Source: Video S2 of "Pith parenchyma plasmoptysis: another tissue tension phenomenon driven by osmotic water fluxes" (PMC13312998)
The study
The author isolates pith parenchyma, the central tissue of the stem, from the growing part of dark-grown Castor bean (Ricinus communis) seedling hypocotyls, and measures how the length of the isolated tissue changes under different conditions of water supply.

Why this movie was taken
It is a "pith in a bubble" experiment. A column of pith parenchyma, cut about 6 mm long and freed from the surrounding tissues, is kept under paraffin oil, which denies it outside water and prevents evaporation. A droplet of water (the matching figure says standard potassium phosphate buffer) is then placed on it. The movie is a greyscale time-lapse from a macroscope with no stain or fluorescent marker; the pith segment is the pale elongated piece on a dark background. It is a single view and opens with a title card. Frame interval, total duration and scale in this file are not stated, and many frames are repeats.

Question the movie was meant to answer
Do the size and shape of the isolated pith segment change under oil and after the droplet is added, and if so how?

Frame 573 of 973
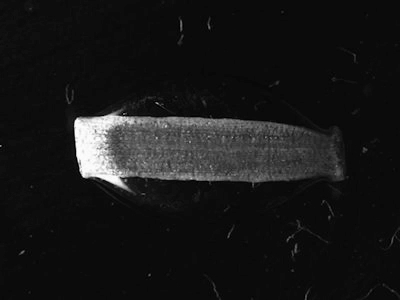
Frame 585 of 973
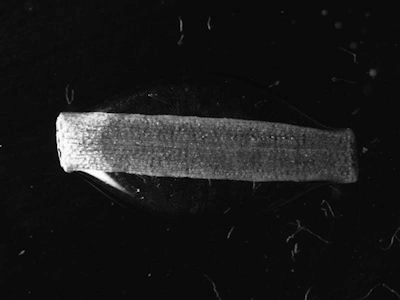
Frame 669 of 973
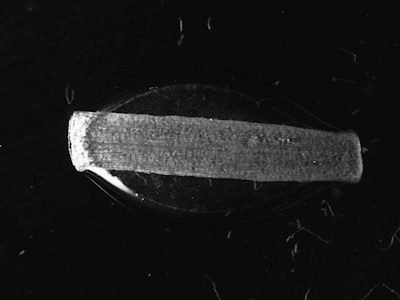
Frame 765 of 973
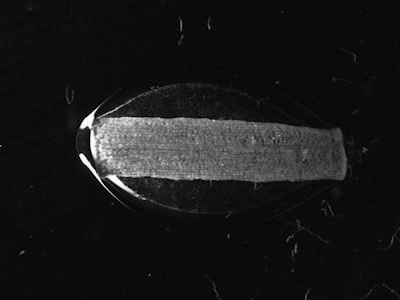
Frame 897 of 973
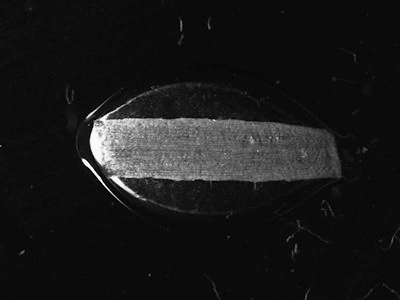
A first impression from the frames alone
Water first lengthens the pith, then the pith contracts below its dry length while still surrounded by water. Seen: the column goes from about 5.3 mm under oil to about 6.1 mm, then falls to about 5.0 mm with an ample droplet margin still present. Surface marks close up in the middle as well as at both ends, so bowing does not explain it. Established: intact walled cells in dilute fluid should swell and then hold. Inference: many cells lose solutes or membrane integrity after overfilling, so their walls recoil. Resting below the dry length suggests the cells under oil still held turgor that is now gone. An alternative is that solutes spilled into the walls and the small droplet draw water out of cells that are still intact.

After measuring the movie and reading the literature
Water stretches isolated pith, then it collapses shorter
A strip of castor bean pith given water under oil lengthens by about 15% and then shrinks to about 5-6% below its dry length while still in the droplet, and the source paper already reports this and explains it as cells bursting from excess water uptake.

What is untested comes first: Video S2 shows a change of shape, not its cause. No movie contains a dye, a turgor reading or a count of burst cells.

The shape change is real. Pith under oil rests at about 267 px, rises to about 309 px when a water droplet is added, and settles at 250-254 px while still in the droplet: 15-16% longer, then 5-6% shorter than dry. Surface marks show that the interior itself contracts, to 0.815 of its spacing at frame 585, with 1.001 in a static stretch, and the background debris does not drift. Tracking failed across the wetting step, so in this movie the comparison with dry length depends on the ends, one of which is rounded by the meniscus.

A second segment, in buffer without oil, closes that gap. Its interior marks were followed from start to rest and go from 1.00 to 1.16 to 0.92. The fall below starting length thus holds in 2 of 2 watered segments filmed to rest. A third lengthens and begins to shorten before its view ends. Pith attached to source tissue, with no added water, retreats slightly and then advances.

I infer that water entry overfills cells, many rupture, and their walls recoil. In the movies, released material surrounds two buffer segments and one marked cell expels grains. Against a simple reading, release starts while the tissue is still lengthening, and cut cells may contribute; one cell does not tell how many burst. The paper supplies stronger evidence: elastic wall strain falls to 0.023 from 0.179, and rapid collapse occurs only below 0.3 MPa. Shrunken pith moved to fresh water did not respond in two segments. That was the reader's test between the two readings, and it counts against reversible water withdrawal.

The finding is the headline of the source paper. Its abstract states elongation beyond 120%, shrinkage below initial size and wall rupture as the cause; Fig. 3A plots this experiment and shows the same debris as the movie. My peak, about 13% above the first image, is lower than the plotted 119.5%, and I could not settle why. All four figures and both other movies were opened; the raw data were not available.

The nearest other paper opened concerns bursting cells in cherry fruit (PMC6588568), a local event in another organ. A narrowing during lengthening was measured cleanly in one segment, but its depth is unseen. Nothing in the reader's finding is left as new.

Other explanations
1. Spilled solutes and a small droplet draw water from intact cells: about 3% as main cause. For: the S2 droplet is small. Against: S1A falls to 0.92 in buffer without a droplet, standard bath 5 mL; shrunken pith moved to fresh water did not respond, 2 of 2 segments (Fig. 1C); strain near zero. Solutes trapped in the walls deep in the tissue are less directly excluded.

2. Capillary squeezing by the meniscus: about 2% as main cause. For: it engulfs and rounds the left end from about frame 315 and may shape that end. Against: interior contraction is already under way by 657-693, and S1A contracts with no oil interface.

3. Refraction, bowing or drift: below 1%. S1A bends visibly, but interior spacing still falls to 0.92; S2 debris does not move.

4. Loss of membrane integrity without wall rupture: about 3%. It would also remove turgor and allow recoil. It does not explain expelled starch grains, but only one such cell was seen, so a mixture is possible.

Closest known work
PMC13312998 (source paper, opened): same tissue, movie, observation and explanation. Nothing in the reader's finding is left as new.

PMC6588568 (Grimm et al. 2019, passages opened): nearest paper outside the source. Same: plant flesh in water, cell volume rises then falls, read as leaking or bursting cells. Differs: local cracking in cherry fruit, not shortening of a whole pith column.

PMC6093493 (abstract only, a check, not opened): background on elastic wall strain.

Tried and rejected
Mask area and major-axis length after wetting: droplet caustics join the mask. Low-threshold end profiles after about frame 317: they include the meniscus. S2 tracking across wetting: correlations too low; S1A tracking used instead. First S1A lengths with a fixed threshold during fade-in: replaced. First S3 reading, taken as no contraction at all: corrected to a small early retreat, then advance. Real-time axis for S2: not attempted, as image spacing is not stated and may be uneven.

